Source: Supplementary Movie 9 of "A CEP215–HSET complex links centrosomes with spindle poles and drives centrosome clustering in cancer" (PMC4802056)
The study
The authors look for proteins that bind CEP215, a component of the material around the centrioles, and test what CEP215 does in dividing cells, using chicken DT40 cells, patient lymphocytes and cancer cell lines. One of these lines is N1E-115, a mouse neuroblastoma line in which more than 99% of cells carry extra centrosomes.

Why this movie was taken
It is part of the live imaging of N1E-115 cells with reduced CEP215. The cells were transduced with a retroviral short hairpin RNA against CEP215 (shCEP215); Supplementary Movie 8 is the companion with a control hairpin. This is a single greyscale transmitted-light view that looks like phase contrast. No fluorescent marker is described, so centrosomes and spindles are not labelled. Cells were kept at 37 °C and 5% CO2 and imaged every 5 min; 64 frames cover about 5 h 15 min. No clock or scale bar is visible in the frames seen, and the scale is not stated.

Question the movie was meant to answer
How do cells with extra centrosomes go through mitosis and divide when CEP215 is reduced?

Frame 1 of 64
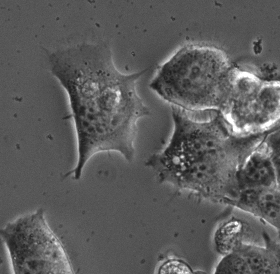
These are mouse neuroblastoma cells that nearly all carry surplus centrosomes, and the experiment asks whether they can still divide in two when CEP215 is depleted. CEP215 sits in the pericentriolar material, which nucleates microtubules and helps hold centrosomes to spindle poles. In other cancer cells, extra centrosomes survive mitosis by being gathered into two poles, partly by the minus-end motor HSET (KIFC1). If gathering fails, a multipolar spindle can pull chromosomes several ways and cleave the cell into three or more. Spindles are unlabelled here, so pole number must be inferred from chromosome plates and furrows.

Most cells are now in interphase: they lie flat and spread, anchored by pointed processes, and several contain dark, nucleolus-like bodies. The large cell at the top of the cluster is thicker and more compact, with a bright margin, but round nucleolus-like bodies are still visible and I see no chromosome plate. It may be approaching mitosis, though one frame cannot show that. Its refractile, lobed neighbour is thicker still; it could be rounding, finishing a division or simply piled on other cells. The cell below holds bright vesicles or droplets, probably storage or degradative compartments. No cell is unambiguously dividing yet.

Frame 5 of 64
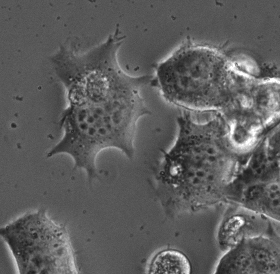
The cells are still mainly in interphase and remodelling their adhesions. Over these 20 minutes the isolated cell pulls in its long straight edge and puts out new spiked corners, as expected when actin-driven protrusion alternates with actomyosin contraction around a few anchor points. Its many nucleolus-like bodies stay distinct, a dozen or more inside one large round nuclear outline, so it is not entering mitosis. So many in one nucleus may mean a genome above the usual ploidy. Two granular bodies lie over the cell beside that nucleus. Its neighbour with the bright vesicles also pushes out a thin lamella.

The large compact cell blunts its pointed end, and fine retraction fibres now fringe its margin. Its nucleolus-like bodies look softer but are still recognisable, so this is more likely ordinary retraction of a thick interphase cell than prophase rounding.

The refractile neighbour extends a blunt lobe over adjacent cells as its boundary with the large cell fades. This favours spreading or crawling over mitotic rounding. The round, granular cell below leaves the field and returns, so it is probably loosely attached; whether it is mitotic or dying is unclear.

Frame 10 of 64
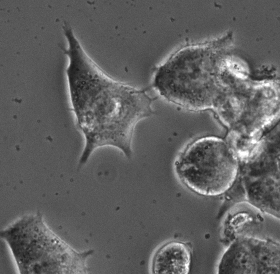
The vesicle-bearing cell enters mitosis. It is still spread, with crisp nucleolus-like bodies, for the first 10 minutes; then these fade as its lamella withdraws, its contact with the large cell above parts, and within about 15 minutes it is nearly a sphere. Nucleolar loss with rounding fits Cdk1 activation: rRNA transcription shuts down and nucleoli disassemble, focal adhesions are released, and a RhoA-driven actomyosin cortex stiffens against rising internal pressure. The round shape makes room for a spindle, where surplus centrosomes must now be gathered or left scattered. I cannot yet resolve a chromosome plate, so pole number is unknown; its bright vesicle persists off-centre.

The large compact cell stays attached and sends out a new pointed process, so it is probably in interphase. The isolated cell narrows and elongates; its nucleolus-like bodies blur only at the end, perhaps because it has thickened, so mitotic entry there remains a guess.

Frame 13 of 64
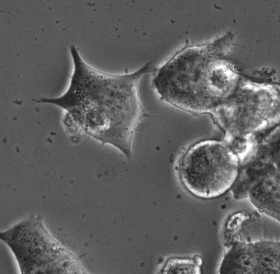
The rounded cell holds its mitotic shape for another 15 minutes and shows no furrow, so it is probably in prometaphase, still capturing chromosomes and sorting its surplus centrosomes. It is now a smoother sphere, and its bright vesicle is no longer distinct, perhaps carried out of focus. Unattached kinetochores would keep the spindle checkpoint on and delay anaphase. Dark granules are visible inside, but no plate I can trust, so I can't tell whether its poles are clustered.

The isolated cell's possible mitotic entry, which I raised earlier, now looks unlikely: it withdraws its lower process, briefly loses contact with the large cell, then extends thin new processes, one reaching back toward that cell. This is interphase exploration.

On the large cell, a refractile lobe shifts inward and becomes a bright ring around a granular centre, either its own thick cytoplasm or part of an overlying neighbour. The loose granular cell pushes out rounded blebs, which suggests cortical detachment and possibly death.

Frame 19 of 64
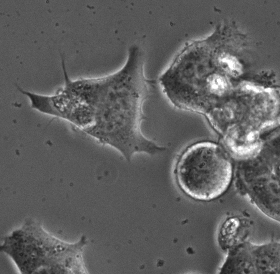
The rounded cell stays in mitosis, now about 45 minutes after becoming nearly spherical, with no elongation or furrow. That suggests anaphase has not begun, probably because some kinetochores still lack stable attachment and the spindle checkpoint is holding. In other cells, extra centrosomes lengthen this stage while poles are gathered, but the wait so far is not long enough to show that. Dark granules shift inside it without forming a convincing plate. Its small bright vesicle, or a similar one, is visible again near the cortex, so the earlier loss was probably a focus change.

On the large cell, the bright ring persists for 25 minutes, then gives way within 5 minutes to two compact refractile bodies. An overlying small cell or fragment may have split or collapsed; the large cell itself keeps its nucleolus-like bodies and fans out a spiky lamella, so it has not divided.

The isolated cell, still in interphase, carries its two granular bodies toward one end, where a lamella spreads, then narrows. One of them bulges beyond the cell margin before lying back within it. They have travelled with the cell since the start, so they are probably vesicle-packed cytoplasm or cell remnants stuck to its surface.

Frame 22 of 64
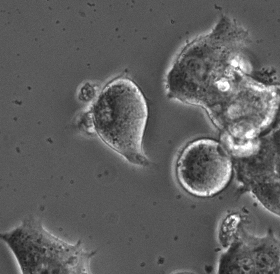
The isolated cell now rounds up, probably entering mitosis. It withdraws its rear processes first, over about 10 minutes, while its nucleolus-like bodies fade. In the next 5 minutes it releases its upper anchor and its contact with the large cell, leaving a thick teardrop held by one tail. This repeats the sequence seen in the vesicle-bearing cell and fits adhesion disassembly with rising cortical tension. As the body contracts, two granular lobes come to sit outside it at the rear. They are most simply the two granular bodies it has carried since the start, left at the margin as the cell pulls in, and not new blebs. Simple detachment or early death could look similar, and thickening itself hides nucleoli, so only a later furrow would settle it.

The already rounded cell remains spherical and unfurrowed, about an hour after rounding. Anaphase still seems delayed, though pole number remains unknown.

The two refractile bodies on the large cell shrink and condense, which favours collapsing fragments over dividing daughters.

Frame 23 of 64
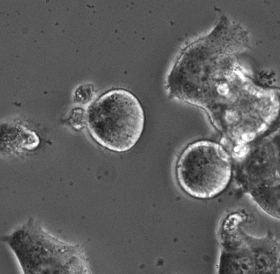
The isolated cell completes its rounding: within 5 minutes it retracts its last tail and goes from a teardrop to a smooth, slightly oval near-sphere. Losing the final anchor probably let an already tense actomyosin cortex pull the cell body round. The even outline, with no blebbing elsewhere, strengthens the case for mitosis over early death, though no chromosome plate is clear. Its two granular lobes stay attached at the former rear and don't join the sphere. That fits bodies it already carried, either remnants on its surface or vesicle-packed cytoplasm, better than short-lived blebs.

The first rounded cell is still spherical and unfurrowed about 65 minutes after rounding, so two neighbouring cells now seem to be in mitosis at different stages. Neither shows how many poles it has.

The large cell keeps distinct nucleolus-like bodies, confirming interphase. Of the two refractile bodies on it, one is no longer distinct and the other remains a small bright ring, again more like degenerating fragments than daughters.

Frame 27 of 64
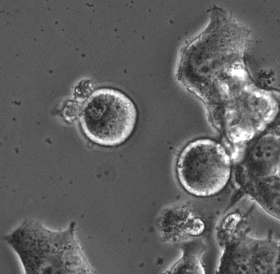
Both rounded cells stay in mitosis without cleaving. The isolated cell goes from slightly oval to nearly a perfect sphere within about 10 to 15 minutes and then holds it, as expected once an evenly tense cortex balances internal pressure. A cluster of vesicles becomes distinct just inside the cortex beside its two granular lobes, which are still attached outside it. The vesicles lie on the side that was the rear before rounding, so they are probably kept out of the spindle region. Their shifting outlines should not be read as chromosomes.

The first rounded cell is unchanged about 85 minutes after rounding. Prolonged checkpoint arrest is increasingly plausible, but whether CEP215 loss or surplus centrosomes causes it can't be told from one cell, and pole number stays hidden.

The large interphase cell releases a pointed corner late in the interval and its edge recoils smoothly. A loose granular, blebbed cell lands beneath the mitotic cell within 5 minutes, too abruptly for crawling, so it was probably floating and dying.

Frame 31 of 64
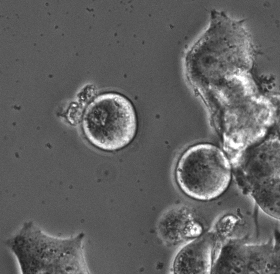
Neither mitotic cell reaches visible anaphase in these 20 minutes. The first stays spherical about 105 minutes after rounding, and the isolated one about 40 minutes after. Both cortices hold their tension without a furrow, consistent with continued checkpoint signalling, though pole number is still hidden. The isolated cell's vesicle cluster stays on the same side. Its two granular lobes look more ragged but remain outside the round body and are not being absorbed, as expected of separate remnants or poorly connected cytoplasm.

A neighbour to the right of the first mitotic cell may be starting to round. Its pointed lower corner gives way between 10 and 15 minutes in, and its margin recoils into a smooth convex edge, leaving a thin strand behind. Its nucleolus-like bodies, crisp at first, blur over the same period. That resembles the two earlier entries, but contraction or thickening alone could explain it.

At the lower edge, another cell advances a thick, bright-edged front up to the granular, probably dying cell, drawing back and re-extending within 5-minute steps. The large cell's upper margin turns spiky, as in interphase remodelling.

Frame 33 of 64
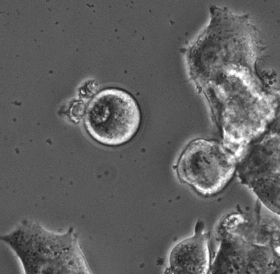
The first mitotic cell breaks its long spherical hold and is probably leaving mitosis. It is still a smooth sphere 5 minutes into the interval; by 10 minutes, about 115 minutes after rounding, its outline is lobed, with a notch on its free lower side and a flattened, ruffled edge opposite. The thinner bright rim on that side suggests the cell is flattening. This speed fits anaphase onset: once the checkpoint is satisfied or overridden, APC/C destroys cyclin B, and spindle signals focus RhoA, so cortical tension becomes uneven and furrows form. The irregular shape leaves room for more than one furrow, but the notch is shallow and no separated chromosome masses are clear. Slippage without division, or early death blebbing, remains possible.

The isolated cell stays round about 50 minutes after rounding, its vesicles still gathered on the same side. The neighbour I suspected of rounding remains spread, weakening that guess. The granular cell disappears within 5 minutes, so it probably floated away.

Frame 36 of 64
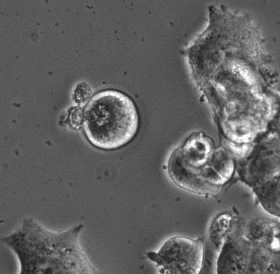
The first mitotic cell now cleaves along more than one plane, which favours anaphase from a multipolar spindle over slippage without furrowing. Within 5 minutes a thick central mound rises inside a flattening rim; by 10 minutes bright ridges separate darker domains, and by 15 minutes, about 130 minutes after rounding, at least three lobes are visible: a compact one on top that encloses two dark bodies, one beside the neighbouring cell with a straight bright boundary, and a broad, spreading crescent. Each pair of spindle poles can specify its own RhoA-driven furrow, so surplus centrosomes left unclustered would produce this pattern. That fits a role for CEP215 in clustering, but one unlabelled cell can't prove it. The lobes still touch, so furrows may yet regress, and overlapping blebs could mimic part of the pattern.

The isolated cell stays round and unfurrowed, about 65 minutes after rounding. A cell at the lower edge becomes domed as its pointed top recoils, then pushes out a blunt process. It has domed and re-extended like this before, so a transient contraction is likelier than mitotic entry.

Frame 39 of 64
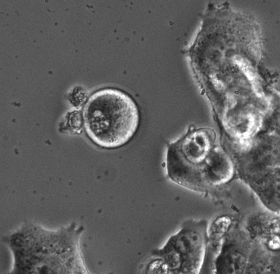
The dividing cell is passing from cleavage into mitotic exit, and its lobes behave differently. The broad crescent re-adheres: over 10 to 15 minutes its curved margin becomes straight edges between anchored corners, as expected when Cdk1 activity falls and focal adhesions reform. The compact upper lobe stays round, still enclosing its two dark bodies, and the one beside the neighbour becomes smoother and more evenly domed. All three persist about 145 minutes after rounding, which favours furrows over transient blebs and supports multipolar division. However, the straight bright line across the side lobe fades within 10 minutes, so it may have been a shallow furrow that regressed or just a membrane fold. The lobes still touch, so three separate daughters are not established.

The isolated cell remains spherical and unfurrowed about 80 minutes after rounding; its clustered vesicles look larger, through fusion or a focus change.

The lower-edge cell alternates between domed and spread within 5-minute steps, then ends flat with distinct nucleolus-like bodies. That confirms interphase, with repeated bouts of cortical contraction.

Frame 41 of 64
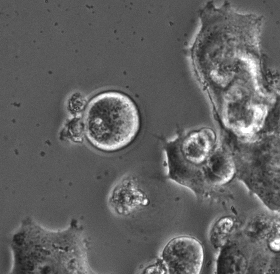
The lower-edge cell contracts again: it is flat with distinct nucleolus-like bodies at first; within 5 minutes it domes, holding on by a corner and a ragged side attachment, and by 10 minutes it is a smooth oval. Its nucleolus-like bodies stay clear while it domes and then blur without disappearing completely, as thickening alone would make them. Both true mitotic entries ended in a bright-rimmed sphere without these bodies, so another transient actomyosin contraction is the simpler reading.

The dividing cell continues its uneven exit. Its crescent puts out fine spikes and its lower edge becomes concave, suggesting traction between new adhesions. The compact lobe stays round and bears a thin-walled bulge, so its cortex is still blebbing, as is common late in cytokinesis but also in damaged cells. No lobe has separated.

The isolated cell remains unfurrowed about 90 minutes after rounding. A granular cell appears within 5 minutes, probably drifting in dead or dying.

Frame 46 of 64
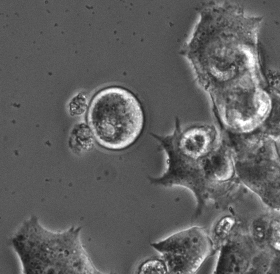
The lower-edge cell spreads again and is clearly in interphase. Within 5 minutes it goes from a smooth oval to flat and anchored, with its nucleolus-like bodies sharp again, then extends and withdraws a long process. That is too quick for a division, so its doming was a transient actomyosin contraction with partial loss of adhesion.

The dividing cell continues into mitotic exit, about 180 minutes after first rounding. Its crescent extends four or so tapered processes and its margins between them draw into concave arcs, as expected when renewed adhesions bear contractile tension. The compact lobe stays round while its side bulge shrinks, and it keeps the two dark bodies it has held since cleavage, possibly reforming nuclei. The line across the side lobe reappears partway through, then fades, so a membrane fold is likelier than a regressed furrow. No lobe has visibly separated, so incomplete cytokinesis remains possible.

The isolated cell is still unfurrowed at about 115 minutes, roughly when the first one left its spherical state, which strengthens the case for delayed anaphase.

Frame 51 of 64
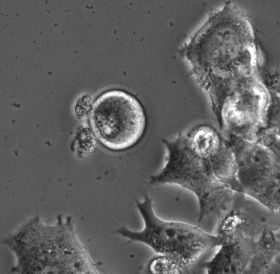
The dividing cell's lobes diverge further, about 205 minutes after first rounding. The side lobe flattens: over 10 to 15 minutes its bright curved edge and dark centre fade, while a short dark process and a thin, streaked lamella become distinct at its base. Falling cortical tension and renewed adhesion would explain this, as in the crescent earlier. The compact lobe stays round but shrinks slightly and turns coarsely refractile. The dark bodies I took for possible nuclei lose definition, which weakens that reading and raises the possibility that this product is failing; multipolar divisions often give daughters with unbalanced chromosome sets. No lobe has visibly separated.

The isolated cell is still an unfurrowed sphere about 140 minutes after rounding, now longer than the first cell waited, so a prolonged mitotic delay is likelier, though its cause remains open.

The lower-edge cell extends, partly withdraws and re-extends processes within 5-minute steps, ending with two long ones. Its nucleolus-like bodies stay distinct, confirming interphase exploration.

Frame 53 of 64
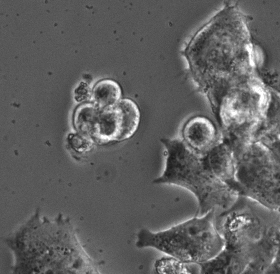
The isolated cell ends its long mitotic hold and cleaves in several directions at once, most simply explained by anaphase on a multipolar spindle. It is still a sphere about 140 minutes after rounding; within 5 minutes several shallow notches indent its cortex together, and 5 minutes later they have deepened into clefts between about four rounded lobes. Simultaneous ingression suggests that RhoA was activated in several zones between separate poles, as expected if surplus centrosomes stayed unclustered. This second case strengthens the multipolar reading, though linking it to CEP215 loss needs the control. The lobes still touch and overlap, so neither their exact number nor complete separation is certain, and violent blebbing could mimic part of this.

The first cell's compact lobe becomes larger, smooth and bright-rimmed, which weakens my suggestion that it was failing; renewed swelling or a rise in focus could contribute.

The lower-edge cell retracts both long processes within 5 minutes, then extends one blunt one, still interphase remodelling.

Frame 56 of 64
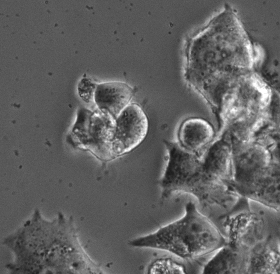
The isolated cell moves from cleavage into mitotic exit, and its lobes keep their boundaries as they soften and re-adhere. Within 5 minutes the central lobe loses its sharp round outline and ruffles appear beneath it. A thin lamella then spreads along that margin, and by 15 minutes the upper lobe has turned angular, with a corner anchored by fine fibres. Falling Cdk1 activity probably lets cortical tension drop and adhesions reform. Clefts now meet in a Y between at least three domains, too persistent for simple blebbing, which strengthens the multipolar reading. The left and central lobes are harder to tell apart, so my count of about four may include overlap, or one furrow may be regressing. All still touch, so complete separation isn't shown.

The first cell's compact lobe remains a smooth sphere about 230 minutes after rounding, still neither spreading nor visibly separating, while its crescent ruffles and partly withdraws a corner.

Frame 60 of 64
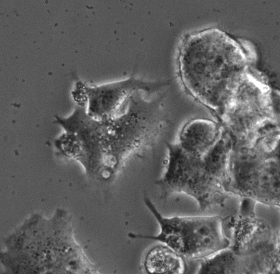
The isolated cell appears to lose some of its furrows as it re-spreads, so a multipolar cleavage may be ending in fewer daughters than it had lobes. The central lobe's outline collapses within 5 minutes, and the sharp boundary between the left and right lobes fades over the next 10 to 15, leaving one broad, continuous-looking sheet with a row of vesicles where they met. Its right side advances a thin lamella while the upper lobe keeps a bright boundary and extends its own process, so it is the likeliest separate daughter. Furrows between poles lacking a robust central spindle often regress, which would leave several nuclei in the larger product; no nuclei are clear enough to count. Two thin products lying edge to edge, with a border too faint to see, remain possible. My count of four lobes was therefore probably too high as a count of daughters.

The first cell's compact lobe stays rounded about 250 minutes after rounding; its lower rim becomes faint where it overlies the other lobes, but its upper margin is unchanged. The large cell withdraws its pointed top and domes, but keeps its nucleolus-like bodies, so mitotic entry isn't established.

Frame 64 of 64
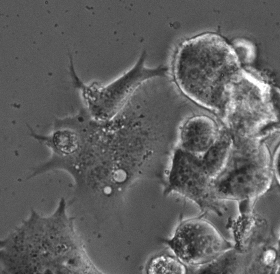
The isolated cell finishes the movie as at least two unequal domains, about an hour after its furrows began. The upper domain stretches into a slender body, anchored by new processes within 15 minutes, and keeps a sharp boundary with the larger one, so it is probably a daughter, though a thin bridge could be hidden. The larger product thins into a broad lamella with no internal furrow returning, which favours furrow regression and possibly several nuclei, though I can't count any. Each product carries one of the two old granular bodies: the upper one settles over the slender daughter, while the other stays compact on the broad sheet.

The first cell's compact lobe stays round and shows a complete outline. The side lobe regains a bright boundary, helped by a neighbour that draws its edges into a thick convex margin, and a gap appears where the two lobes meet the crescent. Three domains about 270 minutes after rounding favour multipolar division, without proving complete separation.

The lower-edge cell withdraws its long processes and domes while its nucleolus-like bodies blur; it has done this before and respread, so mitotic entry stays unproven. Only comparison with control cells can tie these outcomes to CEP215 loss.

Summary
A dividing cell must gather surplus centrosomes into two poles, or a multipolar spindle can direct several furrows. CEP215, in the pericentriolar material, is the component reduced here. Two of these neuroblastoma cells completed the visible sequence. The first lost its nucleolus-like bodies, released its adhesions and rounded by about 45 min. It stayed spherical for nearly 2 h, probably under checkpoint delay, then furrowed along more than one plane at 160–175 min. One lobe spread quickly, another flattened later and a compact one stayed round, leaving three touching domains at 315 min. The isolated cell rounded by 110 min, held for about 140 min, then indented at several sites together at 255–260 min into about four lobes. As its adhesions re-formed, some boundaries faded from about 275 to 295 min, leaving a slender daughter beside one broad product. Other cells kept remodelling; the lower-edge cell repeatedly domed and respread without dividing.

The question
The movie answers partly. Both cells that visibly divided after shCEP215 waited long in mitosis, then cleaved in a multipolar-looking way: the first in frames 33–36, with three domains still present at frame 64, and the isolated cell in frames 51–53. Frames 56–64 suggest that some of its furrows regressed, giving fewer daughters than lobes. In the companion control movie, two rounded cells each pinch into two along a single furrow, which fits a role for CEP215 in gathering surplus centrosomes. That movie lasts only 50 min and does not show those cells rounding, so the mitotic delay cannot be compared. In N1E-115 cells, about 30% of mitotic cells are in prometaphase with multipolar spindles, poles are normally gathered by metaphase, and knocking down KIFC1 makes about 65% of mitotic cells multipolar (PMC4260758). Poles and chromosomes are unlabelled here, complete separation was never shown, and two cells give no frequency. The isolated cell also began with a dozen or more nucleolus-like bodies in one large nucleus, against roughly six to ten in interphase nuclei of the control movie. A higher ploidy, with more centrosomes, could therefore contribute. Attribution to CEP215 loss needs counts in both conditions and confirmed knockdown.

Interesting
The first cell's compact lobe stayed round for over 2 h after furrowing, while the crescent beside it re-adhered within about 15 min. It may have received too few chromosomes or adhesion components, or may simply have lacked free substrate. It held two dark bodies for about an hour after cleavage, which may be nuclei. I am moderately sure of the difference, not its cause. Tracking labelled histone and focal adhesions with a death reporter would test this.

The isolated cell's vesicles stayed on one side through mitosis, and its larger product ended with two large pale vacuoles. These could be swollen endolysosomes, macropinosomes or lipid droplets, perhaps unequally inherited. I am fairly sure of the one-sided clustering, unsure of their identity and inheritance. Lysosome, dextran and lipid dyes would distinguish them.

The isolated cell carried two granular bodies from the first frame; they were left outside the sphere when it rounded, and each ended on a different product. They may be remnants of dead cells stuck to its surface or vesicle-packed cytoplasm still joined to it. I am fairly sure they predate rounding, unsure what they are. A membrane marker, a dead-cell dye and photobleaching would show whether they belong to the cell.

